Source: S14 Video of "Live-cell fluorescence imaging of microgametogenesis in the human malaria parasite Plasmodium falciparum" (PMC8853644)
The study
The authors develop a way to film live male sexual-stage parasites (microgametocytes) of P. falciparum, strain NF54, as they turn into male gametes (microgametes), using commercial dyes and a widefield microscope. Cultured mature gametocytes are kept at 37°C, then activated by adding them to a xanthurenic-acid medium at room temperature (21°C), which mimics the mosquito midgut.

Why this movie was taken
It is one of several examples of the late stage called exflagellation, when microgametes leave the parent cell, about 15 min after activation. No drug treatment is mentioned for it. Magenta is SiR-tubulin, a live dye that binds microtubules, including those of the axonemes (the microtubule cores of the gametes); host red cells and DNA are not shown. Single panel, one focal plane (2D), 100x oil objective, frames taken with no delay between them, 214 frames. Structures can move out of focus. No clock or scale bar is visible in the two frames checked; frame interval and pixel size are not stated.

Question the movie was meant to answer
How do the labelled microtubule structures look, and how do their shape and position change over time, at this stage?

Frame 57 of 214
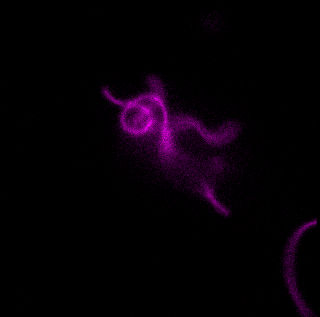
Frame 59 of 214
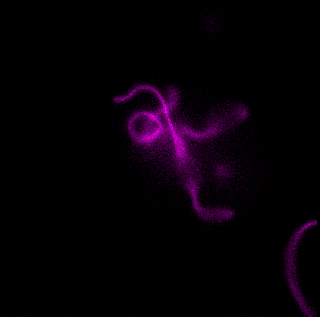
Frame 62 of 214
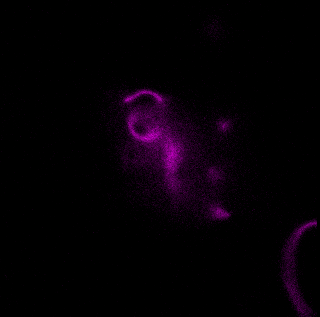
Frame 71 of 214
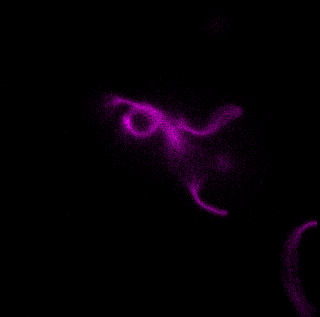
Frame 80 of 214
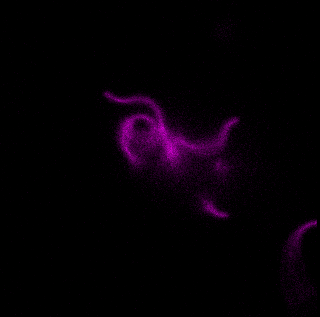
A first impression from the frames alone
The loop keeps nearly one size for most of the film while a probable tail of the same axoneme still bends. Frames show: a ring of similar size at 55, 59, 71, 74, 140, 171, 181, 189 and 214, allowing for late blur. A short limb leaves its outer side at 67-80 (at 80 it lies concentric with the ring), beside it at 116-122 and pointing outward at 201 and 208. Inference: active and fixed-curvature regions may coexist on one axoneme. A membrane pocket, adhesion of the axoneme to itself, or a stretch where dynein is arrested on one side would each do this. The concentric limb at 80 could mean more than one turn. A constant loop size would suggest a physical limit, such as confinement or elastic balance, setting the curvature.

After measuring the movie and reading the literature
Axoneme curl holds its size; limb probably separate
In one malaria cell, a microtubule core of a forming male gamete curls into a nearly closed circle of steady size in the sharp early frames, but the moving limb beside it is probably a second core, and later rings are too blurred or intermittent to show that the size stays constant.

The tests that would settle this claim could not be run: a membrane label, fast 3D imaging, and an unbroken track of the limb. What follows concerns one loop in one cell.

Late in male gamete formation, microtubule cores (axonemes) leave the malaria parasite's body and beat. In S14 one curls into a ring. The first reader proposed that the ring keeps one size for most of the film while a tail of the same axoneme still bends.

While sharp, the ring is steady: radius 12.7 +/- 0.5 px in six frames of 15-20 and 13.2 +/- 0.5 px in twelve of 46-75, about 1.4 um if the camera pixel is unbinned. It was largely lost from view in between. Later fits drop to 9.6 px (171-214). Blurring a simulated 13 px ring explains much of that, but frames 85, 97 and 136 remain small, with mid-walls of 9.0-10.2 px. Late constancy is therefore not shown.

'Most of the film' fails. A detector checked at a control site is positive in 33 of 33 frames of 43-75, but in 2 of 38 of 98-135 and 8 of 35 of 136-170, with a 28-frame gap. That one ring lasts throughout is an inference.

The limb is real (66, 70, 73, 80, 83, 91) but probably belongs to another axoneme, about 70%. The reader began at frame 55; earlier frames show an open curl joined to the body at one side and stopping abruptly at the other, in nine frames, with a separate filament below it in 15-20. Both ends are then accounted for. The limb later meets the ring well away from that tip in four of four unwrapped frames. Against this, the ring closes by 65, the old tip is only weakly marked in 73, and the join is tangential and extra bright, as more than one turn would also give. The first reader's version keeps about 25%.

What holds the curl is untested. Neighbouring arms seldom bend so tightly (median 20.7 px, 1st percentile 14.5, minimum 12.4), so the ring lies at the tight end of the range. S10 has a lasting ring of 14.3 px that appears wrapped round the cell body; wrapping round cytoplasm is a live rival. None of five other movies showed the free curl with a limb.

The source paper describes coiled axonemes but not this ring. Volume EM in P. berghei shows axonemes coiled around the nucleus inside the cell. What is left is a modest, single new case of a known kind.

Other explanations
1. One axoneme with more than one turn and a moving tail (first reader), about 25%. For: tangential join, closed ring from about 52, extra brightness at the join, concentric limb at 80. Against: body attachment and free tip account for both ends in nine earlier frames; a second filament is present. It could hold if the axoneme slid further out of the body after frame 49.
2. Axoneme wrapped round residual cytoplasm or a membrane pocket, about 25% (can be true together with either of the above). For: the S10 ring of similar radius at the body. Against: hole is dark early (hole/peak 0.16-0.21 in 18, 48, 65) and the curl is open in 44. No membrane label, so untested.
3. One-sided dynein activity or a built-in bend as the cause, about 40%, inferred only. For: radius is 12.7 px before and 13.2 px after the loop was lost from view. Neighbouring arms have median 20.7 px, 5th percentile 16.1, 1st percentile 14.5, minimum 12.4 px, so they reach this curvature only rarely: this argues against calling the loop a common beat shape, while the minimum shows that it is within reach of a normal arm. It does not separate an ordinary bend limit from confinement.
4. Rings of 15-97 and of 171-214 are different structures, about 30%: the centre moves from (148,124) to (134,169) across the long gap.

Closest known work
Nearest opened: PMC10719364 (passages), P. berghei volume EM; axonemes coil around the nucleus in a band inside the cell. Same: axonemes held in coils within a cell. Differs: fixed, before or during emergence, no free curl over time. What is left as new is only a curl of measured, steady radius in a live exflagellating P. falciparum cell, n=1.
PMC4150949 (passages): exflagellation needs vigorous beating; free gametes beat fast or slowly. No held loop in the passages read.
PMC8853644 (source, opened): coiling round the body, no loop measurement.
PMC4924999 and PMC10063217 (abstract openings only): curvature-based control of beating in Chlamydomonas and sperm; not Plasmodium loops.

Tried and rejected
An unseeded ring search locked onto the upper arm's bend; hand-seeded fits replaced it, which adds selection. Fits with filaments crossing the ring were left out. The frame 44 mid-wall value of 17.2 px and its angular profile were set aside because the hand-placed centre was off the ring. Reading the late shrinkage as a proven size change was rejected after the blur simulation, but so is reading it as proven constancy. The S11 fit was rejected (40% coverage). Beat frequency was not measured, so 'beating' of the arms or limb is a visual judgement, and the test of radius against limb phase was not made. Membrane-pocket and dynein causes are untestable with tubulin label alone. Four literature searches (33, 34, 35, 39), titles and abstracts only, found no held loop in Plasmodium gametes.

